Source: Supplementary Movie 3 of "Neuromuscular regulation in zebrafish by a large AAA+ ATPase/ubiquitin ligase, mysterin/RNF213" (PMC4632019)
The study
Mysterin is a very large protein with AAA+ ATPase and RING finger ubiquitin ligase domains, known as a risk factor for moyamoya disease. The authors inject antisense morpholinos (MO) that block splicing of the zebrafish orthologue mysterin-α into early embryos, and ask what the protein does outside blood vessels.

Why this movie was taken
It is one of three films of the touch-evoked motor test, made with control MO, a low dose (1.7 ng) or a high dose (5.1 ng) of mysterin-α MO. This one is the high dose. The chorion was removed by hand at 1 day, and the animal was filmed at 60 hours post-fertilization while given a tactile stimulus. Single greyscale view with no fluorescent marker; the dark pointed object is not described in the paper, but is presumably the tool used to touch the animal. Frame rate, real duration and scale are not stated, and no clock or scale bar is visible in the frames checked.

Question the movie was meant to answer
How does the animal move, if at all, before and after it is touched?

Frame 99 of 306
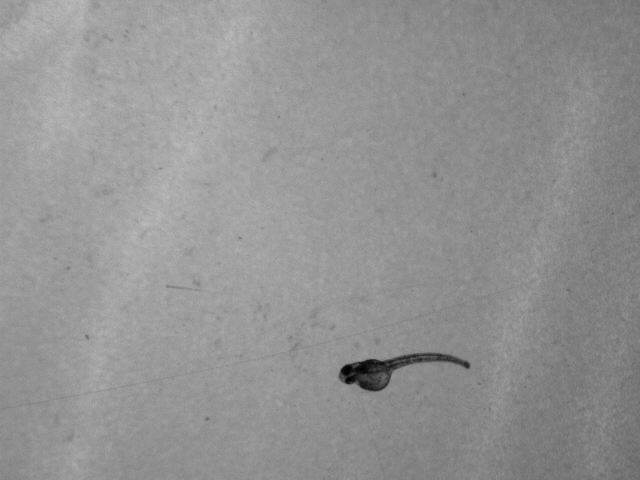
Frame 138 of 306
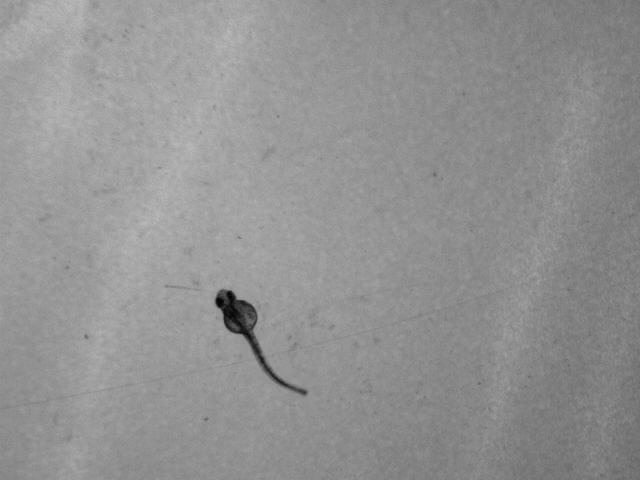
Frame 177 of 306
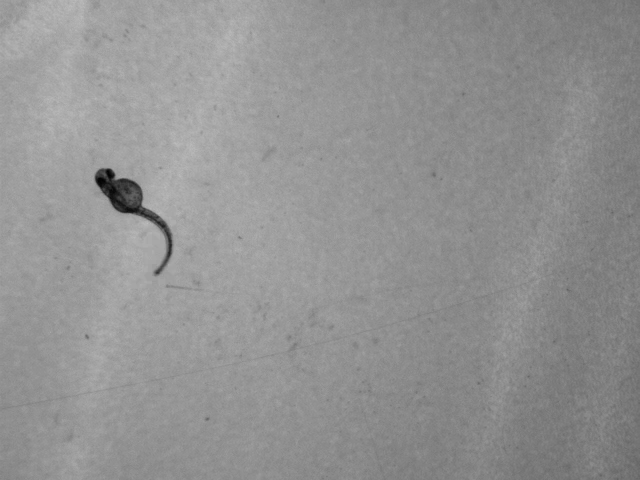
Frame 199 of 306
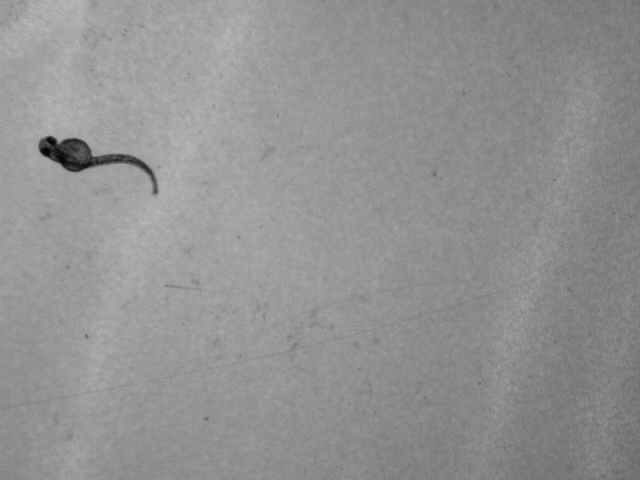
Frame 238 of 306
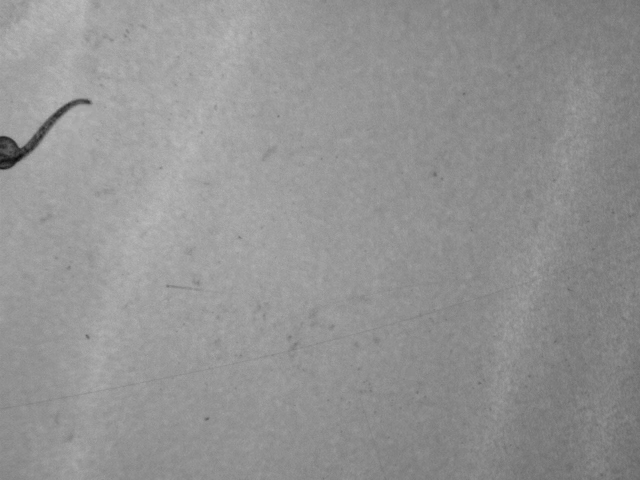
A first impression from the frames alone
Deep, regular tail beats produce very little travel, so the deficit may lie in turning bends into thrust rather than in making them. Seen: the trunk bends deeply to both sides (for example frames 131, 140, 177, 192, 201, 227) with a travelling S-shape, yet my notes put travel at only about 0.1-0.15 body length per beat, against about 0.4 in the control film. Travel per beat does not depend on frame rate. Weak muscle alone would be expected to shrink bends as well as thrust, although a small, low-load tail can still bend far with little force. Inference: candidates are low bending speed or force, a shallow or reduced median fin fold (transparent and not resolved here), a thin trunk that pushes little water, or drag and yaw from the large yolk. Bend angle alone could then understate the defect, and distance alone could wrongly assign it to nerve or muscle.

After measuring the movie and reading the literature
Near-normal tail bends that barely move the fish
In one filmed zebrafish embryo with strongly reduced mysterin, the tail bends nearly as far as in the one control fish, but it beats about a third slower and carries the large-yolked body less than half as far per beat, a pattern already described in a zebrafish muscle disease.

What cannot be tested comes first. There is one animal per dose, and no measurement of drag, muscle force or fin fold, nor any yolk-matched control. The films can show how these three fish moved, not why.

The travel deficit is real. Once upright, the high-dose embryo moves a median 0.152 body length per beat (16.5 beats), the control 0.418 (4.5 beats) and the low-dose embryo 0.199 (12.5 beats). None of 45 high-dose or 24 low-dose beat displacements, which overlap, reaches the lowest of 8 control ones.

The bends are close to normal, with a caveat. Raw swings are 184 degrees in the high dose and 171 in the control. But the control is sampled only about 3.4 times per beat. With the high-dose film resampled in the same way, its swing drops to about 150 degrees, about 12% below control, while its travel per beat hardly changes. The low-dose fish bends less overall (125 degrees). So near-normal bending with poor travel is clear in one of two morphants.

The first reader's inference is only partly right. Making bends is affected too, in speed: the period is 5.3 frames against 3.4-3.7, and tail-tip speed is about 0.6 of control. Figure stamps support about 200 frames per second, although two control stamps do not fit well. Within the high-dose film travel also rises with bend size (r=0.84, 13 windows), so bending and thrust are not separated. And weak muscle need not shrink bends: dystrophin-mutant larvae keep amplitude while stroke rate and distance per stroke fall.

A slow start adds to the low mean speed: 11.5 beats with almost no travel while the embryo lies on its side and rolls.

For cause, the authors' group data show disrupted fast muscle, a delay of about 20 hours, and recovery of roughly 30% of lost speed by fast-muscle mysterin. Both filmed morphants carry a wide yolk (0.106-0.118 against 0.079 body length). A recalled, untested scaling suggests that slow beating alone would not cost this much. I therefore favour slow muscle plus a delayed, bulky body (0.6), with muscle or nerve alone still credible (0.25).

The source paper plots mean speed only. The pattern is a new case of the one described for dystrophin (PMC12180146). The possible novelty, a contribution from body form to the mysterin defect, is unproven: delay explains the yolk, and sparse expression in S4c could explain the partial rescue.

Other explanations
1. Muscle or nerve weakness alone. For: dystrophin mutants keep tail amplitude while stroke frequency, angular velocity and distance per stroke fall (PMC12180146); fast-muscle rescue recovers roughly 30% of lost speed despite sparse expression. Against: only the recalled scaling and the large yolk. Not excluded. Probability 0.25.
2. A mysterin-specific fin-fold or trunk-depth defect. For: side-view trunk about 11% shallower than low dose (0.102 against 0.115 BL, 13 and 8 frames). Against: dorsal trunk width is not reduced (0.074 BL high, 0.069 control); no control side view; fin fold unresolved; delay would look the same. Probability 0.07.
3. Dish contact or lying on the side. For: 11.5 beats with almost no travel at the start. Against: travel stays low in the 16.5 upright beats. Contact itself was not seen. Probability 0.05 as main cause.
4. Artefact of sampling, escape phase or time stamps. Resampling lowers measured bend (184 to about 150 deg) but leaves travel at 0.15-0.16; control without the C-start is still 0.418. Residual probability 0.03.

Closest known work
Nearest: PMC12180146 (opened), dystrophin-deficient zebrafish at 6-7 dpf. Same: tail amplitude little affected, slower strokes, less distance per stroke and lower speed. Differs: many animals, muscle force measured, another gene, older larvae. It contradicts the premise that weak muscle should shrink bends. What is left as new here is only the same pattern in one mysterin morphant, with a large yolk and an upright-rolling slow start.
PMC9732867 (opened): early-hatched zebrafish are shorter, have underdeveloped fins and slower bursts. No tail kinematics in the passages read.
PMC8634626 (opened): fish larvae change speed mainly by frequency, not amplitude.
PMC7029186 (opened): larval tail beats are mainly 20-40 Hz, so about 38 Hz is within a normal larval range.
PMC4632019 (source, opened): mean speed only.
Seen only in search: PMC10492801, PMC8099186.

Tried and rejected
- Bend fully equal to control: narrowed; about 12% smaller swing at matched sampling.
- Coarse control sampling as the cause of the travel difference: rejected, resampled high dose stays 0.152-0.158 BL per beat.
- Complete uncoupling of bend and thrust: not supported, r=0.84 across 13 windows in the high-dose film; rolling upright confounds this.
- Thin trunk seen from above: rejected.
- Missing travelling wave: rejected, wavelength similar.
- Duplicate frames: none in the main film.
- First segmentation merged fish and tool in the low-dose film; redone.
- Exact control beat rate in Hz: left uncertain, time stamps inconsistent.
- Fin fold: not resolvable.
- Literature on yolk drag: nothing direct in one search.

